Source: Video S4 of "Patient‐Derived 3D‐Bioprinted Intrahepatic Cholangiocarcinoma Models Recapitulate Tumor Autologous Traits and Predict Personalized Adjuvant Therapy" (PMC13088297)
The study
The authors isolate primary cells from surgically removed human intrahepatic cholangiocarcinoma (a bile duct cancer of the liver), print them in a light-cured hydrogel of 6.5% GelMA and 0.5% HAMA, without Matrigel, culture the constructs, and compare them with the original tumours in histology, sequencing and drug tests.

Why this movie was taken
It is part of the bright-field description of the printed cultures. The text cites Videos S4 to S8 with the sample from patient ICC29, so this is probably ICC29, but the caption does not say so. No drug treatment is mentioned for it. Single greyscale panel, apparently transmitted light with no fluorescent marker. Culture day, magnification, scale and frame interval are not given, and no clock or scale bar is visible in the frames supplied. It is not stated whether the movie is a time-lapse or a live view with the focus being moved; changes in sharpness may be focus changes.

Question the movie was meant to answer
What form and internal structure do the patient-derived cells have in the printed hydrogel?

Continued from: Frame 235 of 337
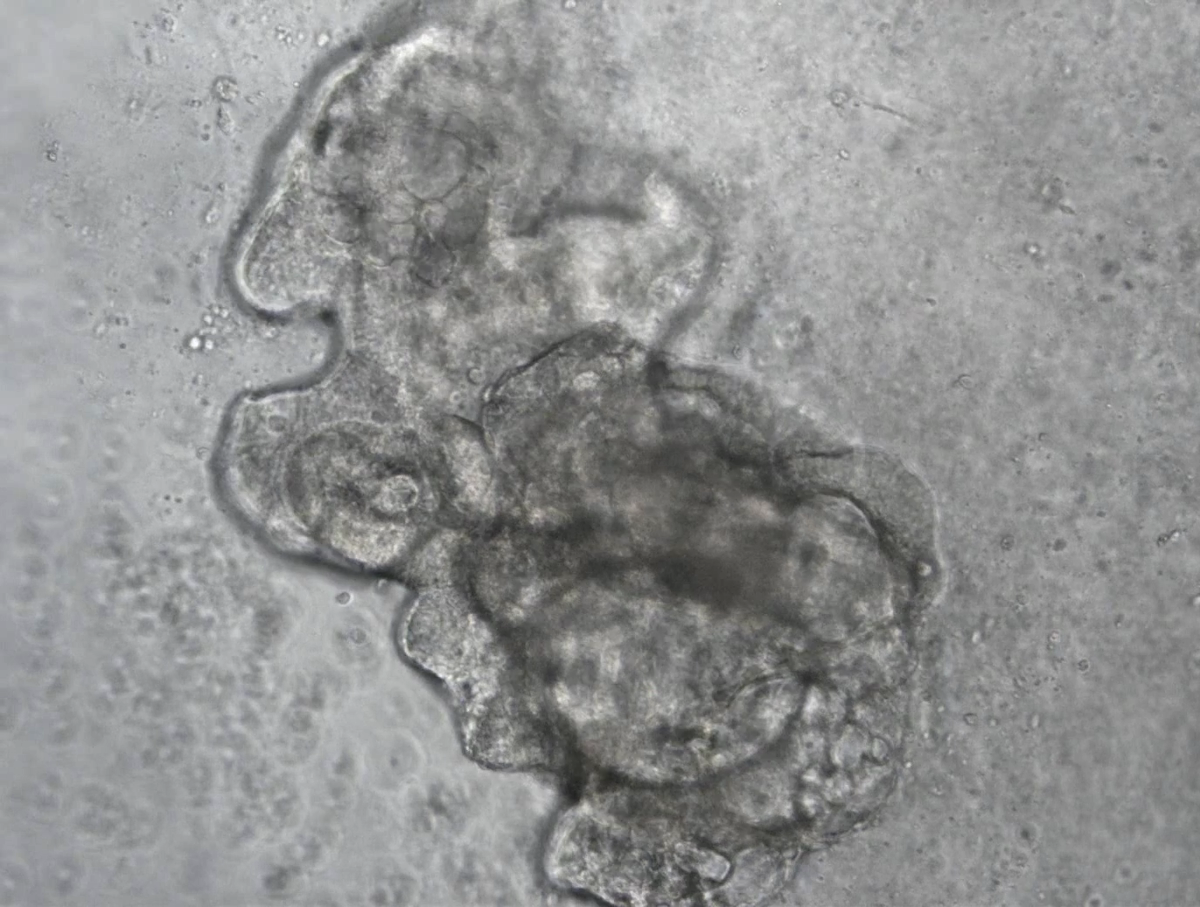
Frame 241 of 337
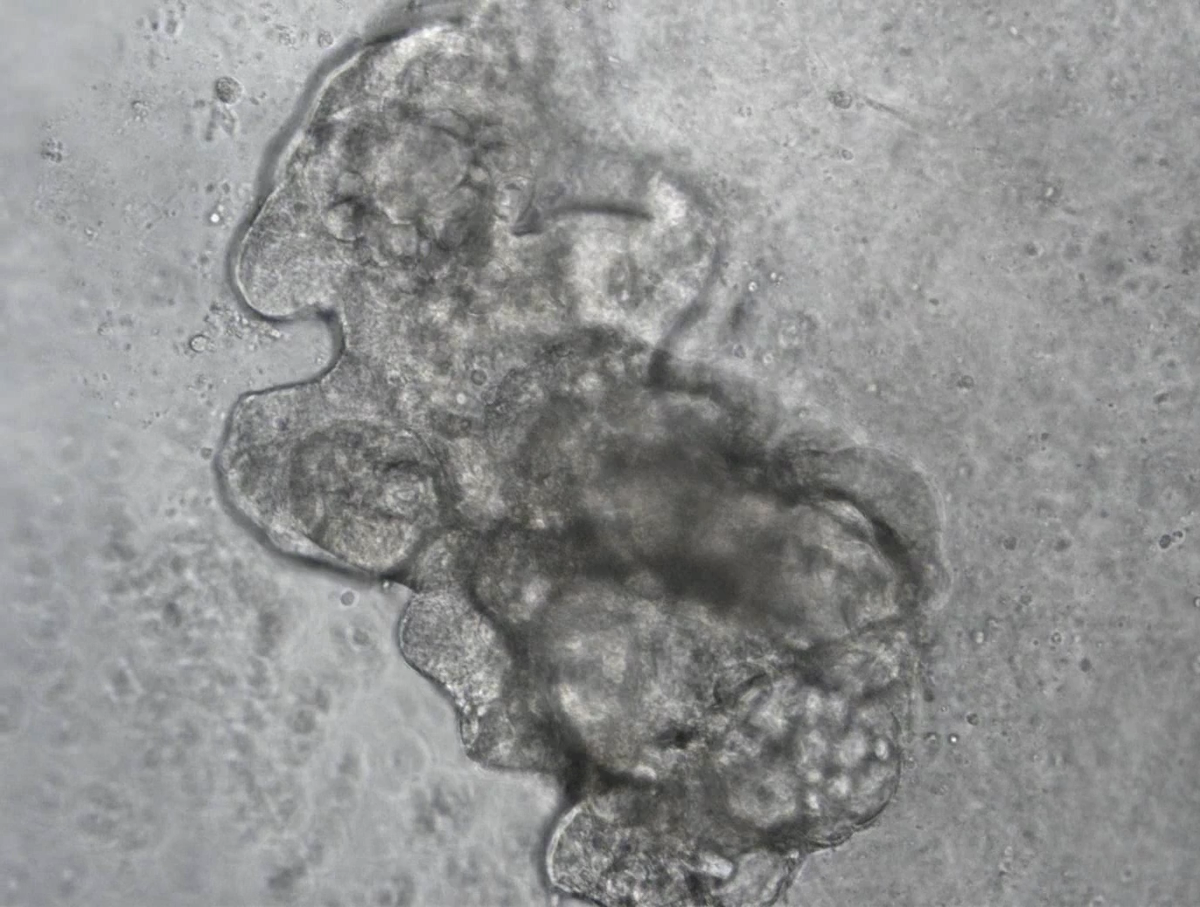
The tumour tissue still does not grow or move. After a pause to frame 237, the focus steps on in frames 238 and 241, and the cluster in the upper lobe shows how its units pack. The foam-like partitions give way to separate, rounded outlines grouped around a larger, paler area. Cysts or swollen cells would look this way if they flatten where pressed together and dome where they are free. My early reading of round bodies bordering a cavity and my later one of crowded compartments were therefore probably two levels of the same cluster. The darker angular compartment loses its outline, so its shape and darkness belonged largely to the level just left, perhaps a unit squeezed between neighbours.

The dense mass's crumpled edge and the nested body's rim fade, while the paler lobes' outer margin sharpens into a thin, smooth line around the cleft. This supports a continuous epithelial surface there, at a different level from the mass's crest. An oval body also appears beneath the side lobe's fold, perhaps a cell or vacuole.

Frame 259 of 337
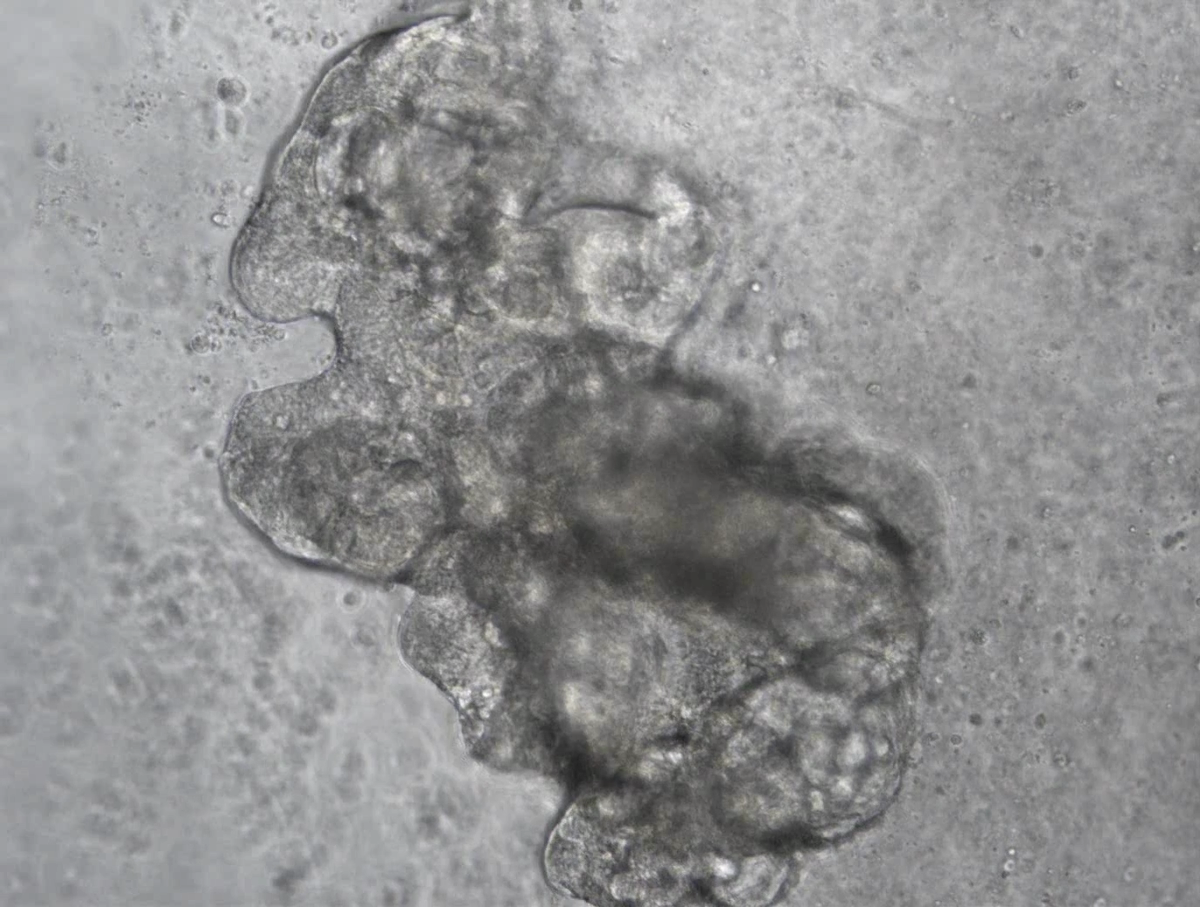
The tumour tissue still does not grow or move. The focus advances gradually toward the level of the movie's opening without reaching it, and by 259 matches about frame 47; the side lobe again looks like a chamber. Its arch sharpens into a thin, curved wall over a pale, rounded space, so its flatter look belonged to another depth. I therefore partly restore my cyst reading, although a domed fold would look similar. The small round compartment beside it also reappears where it lay near frame 42, which makes it a lasting cyst, vacuole or cell. It is not the oval compartment that faded early on, which sits against the dense mass and is still faint here.

The body nested below the cleft loses its rim while its granular surroundings remain, again suggesting a small object within a textured nest or filled gland. In the lower lobe, a curved border now partly encloses the pale chambers, so they probably belong to one rounded unit, as in a cribriform-like gland or a group of vacuolated cells. The core stays opaque.

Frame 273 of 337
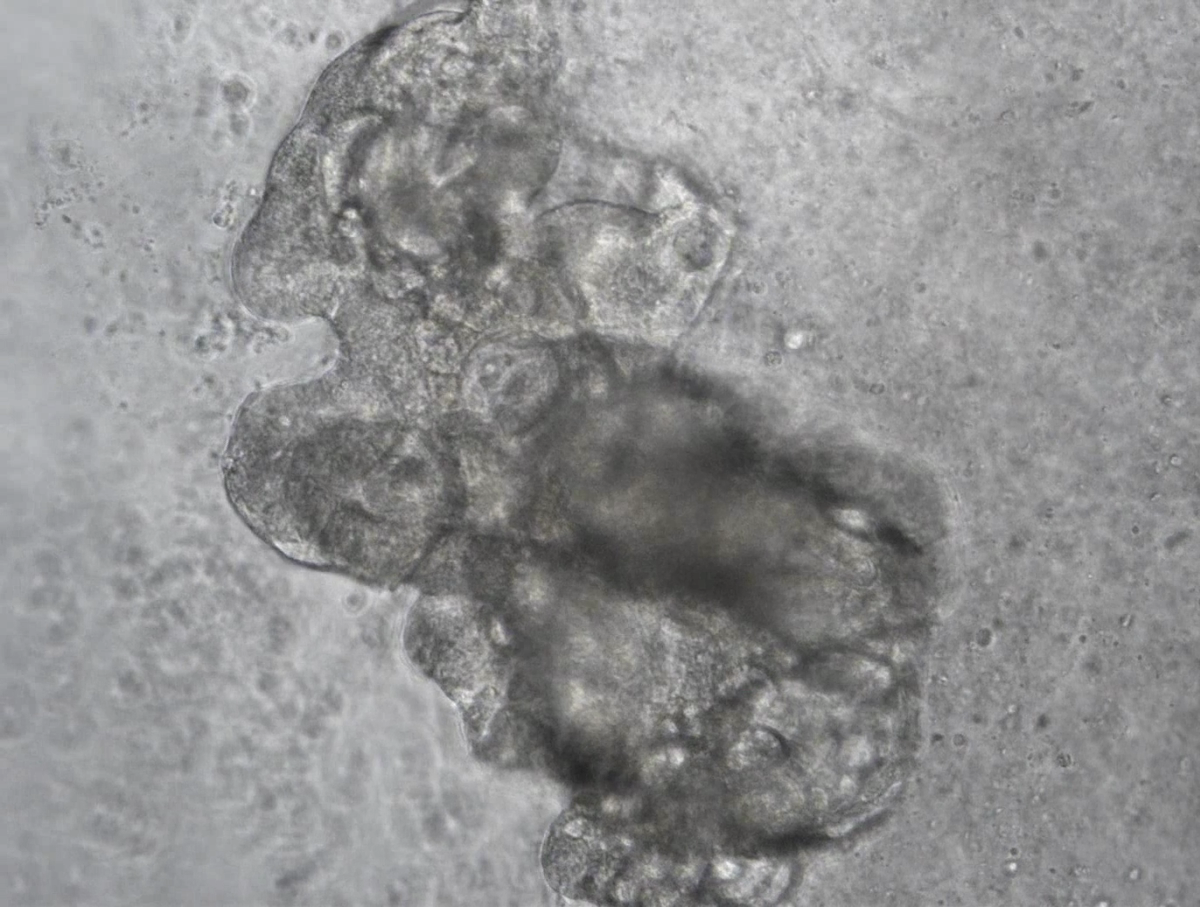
The tumour tissue still does not grow or move. The focus advances fastest around frames 265–267 and by 273 has almost regained the opening level, which brings back a small, rounded unit wedged between the paler tissue and the dense mass. It is the oval compartment of the first frame, in the same place and with similar round bodies inside, so both the unit and its contents are stable. Its thin wall closes most of the way around, with a second contour just inside it in places. A miniature gland or cyst with shed cells in its lumen would look like this, as would a vacuole holding debris; the double contour may be partly an optical fringe. The round compartment beside the side lobe fades, so it is a separate unit at a neighbouring level.

The side lobe's wall sharpens along its outer flank while the arch persists, strengthening the cyst reading. A dark, round body lies at its outer corner, as it did at the opening, perhaps a cell or clump in or against the wall. In the upper lobe, a smooth curve now bounds the inner cluster, suggesting one rounded unit. The lower lobe's pale chambers blur, so they lie mainly at another depth.

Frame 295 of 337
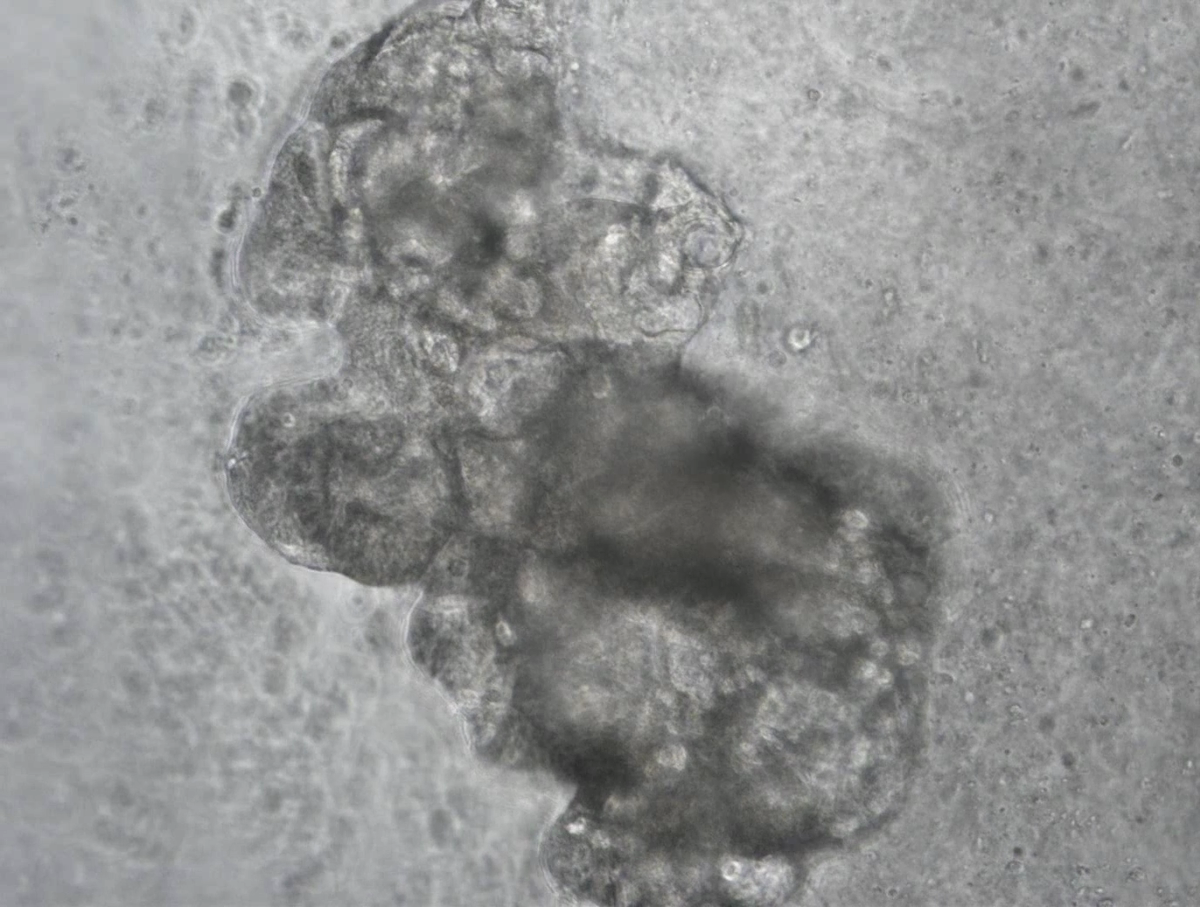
The tumour tissue still does not grow or move. The focus barely changes until about frame 280, then advances, fastest from 288 to 295. It probably now passes beyond the opening level, to the far side of the side lobe. There the arch fades to a short segment and the pale space fills with wavy, crumpled contours. A cyst's domed wall grazed near its top or bottom could look like this, as could a pleated sheet or cells on its surface, so a smooth, empty cyst is less certain. The dark body at the lobe's corner becomes a pale, ringed sphere, so its darkness was optical, and a rounded cell or vacuole fits better than a clump.

The wedged unit loses its closed ring but keeps its inner bodies, so it probably curves shut near here. A small compartment beside it, toward the cleft, sharpens. Below the cleft, a dark partition becomes crisp between the granular lobe and its paler neighbour, probably an epithelial wall or a fold.

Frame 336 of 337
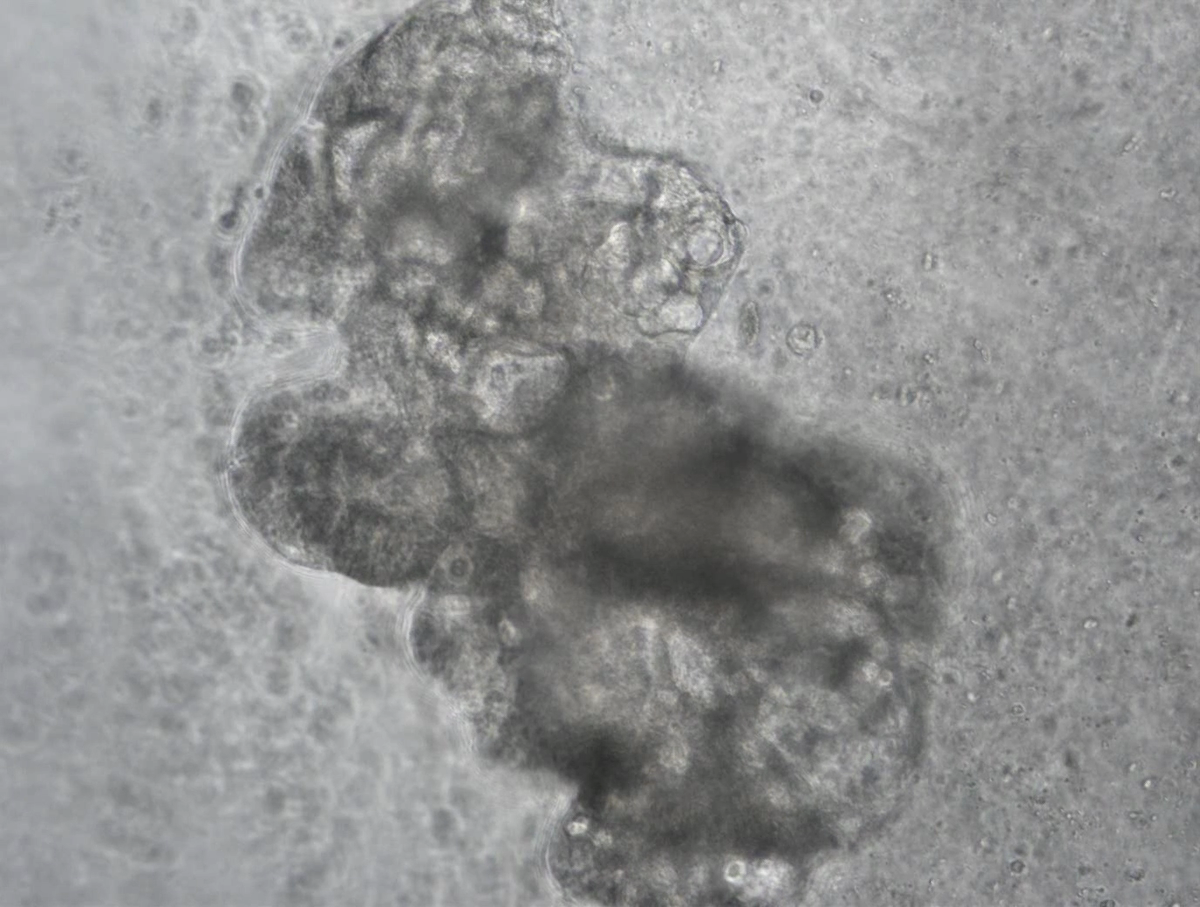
The tumour tissue ends the movie without visible growth or movement. The focus advances until about frame 315, then holds nearly still, and in the side lobe the crumpled contours resolve into small, thin-walled, rounded compartments against the outer wall. I therefore correct my last note: a cluster of small cysts or vacuolated cells now fits better than a pleated sheet. The sphere at the lobe's corner gains a clear, complete rim, and a neighbour closes into a lobed outline. The wedged unit keeps a curved wall toward the dense mass and its small inner bodies, so it reaches deeper than I suggested, while the partition below the cleft blurs.

Taken together, the depths show a cohesive, multilobed structure of cyst-like units, crowded small compartments and more textured lobes. This is compatible with retained gland-forming behaviour, but lumens, polarity, mucin and malignant identity need staining, and the opaque core remains unresolved.

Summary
Patient-derived cholangiocarcinoma cells form one cohesive, multilobed tissue in the printed gel, probably held together by cell–cell adhesion. No growth, division, migration or contraction is visible. Tissue detail and gel particles change sharpness together, and when the same depth is revisited the tissue superimposes on its earlier outline to within half a pixel. The movie is therefore best read as a focus sweep through a stable structure, although the elapsed time is unknown.

At the opening level (frame 1), smooth lobes surround a deep cleft and the core is opaque. By frames 95–108, the dense mass separates into adjoining rounded units, including a large thin-walled cyst-like one, and the core looks paler. Around frame 123 a nest of small compartments appears beside it. The focus then moves on to a flat layer of loose round bodies (about frames 160–180) and reverses, and the same folds and compartments return in place (185–197), so they are lasting structures. Thin-walled chambers and a nested round body below the cleft are clear around frames 217–235. The focus regains the opening level at about frames 279–283, then passes beyond it until about frame 315, showing small compartments in the side lobe at frame 336.

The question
The movie answers this partly. The overall form is clear, although the tissue runs out of the field at both ends: a large, multilobed, smooth-edged structure rather than dispersed single cells (frames 1, 95, 235). Its interior is compartmented and mixed, with large cyst-like units (frames 95–108, 205), clusters of small thin-walled compartments (197, 235, 336) and more textured lobes that could be packed glands or solid nests (63, 235). This is compatible with gland-forming behaviour. The movie cannot show whether the spaces are true lumens or vacuolated cells, whether the cells are polarised or malignant, what fills the core, or how the structure arose. It shows one structure. Companion videos S5 and S6 show a compact lobed mass and a single large cyst with smaller compartments along its wall, so the form varies, but three examples do not show what is typical.

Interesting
1. Large cysts, small chambers and textured lobes coexist in one tissue (frames 95, 197, 235). In Matrigel, one cholangiocarcinoma organoid line likewise held hollow cysts next to grape-like structures (PMC8395494). Here they could reflect differing polarity or secretion, distinct subclones, or fused clusters. The mixture is fairly certain; the cause is not. Cleared whole-mount staining for ZO-1, ezrin, EpCAM, KRT19 and mucin, with clonal barcoding and time-lapse from printing, would help.

2. No invasive strands or protrusions are evident along the resolved borders (frames 1, 95, 235). The tissue may expand collectively, be confined by the gel, or simply be quiescent. I am moderately sure of the appearance, but thin processes could be missed. Long time-lapse with labelled F-actin, in gels of varied stiffness or with protease inhibition, would test this.

3. Small bodies lie within or against several compartments (frames 1, 197, 235, 273), and many loose round bodies lie in one plane beside the tissue, with some overlying the lobe below the cleft (160–180). Shedding or death could explain both; unincorporated cells that settled could explain the loose ones. This is tentative. Live/dead dyes, cleaved caspase-3 and tracking of labelled cells would distinguish them.

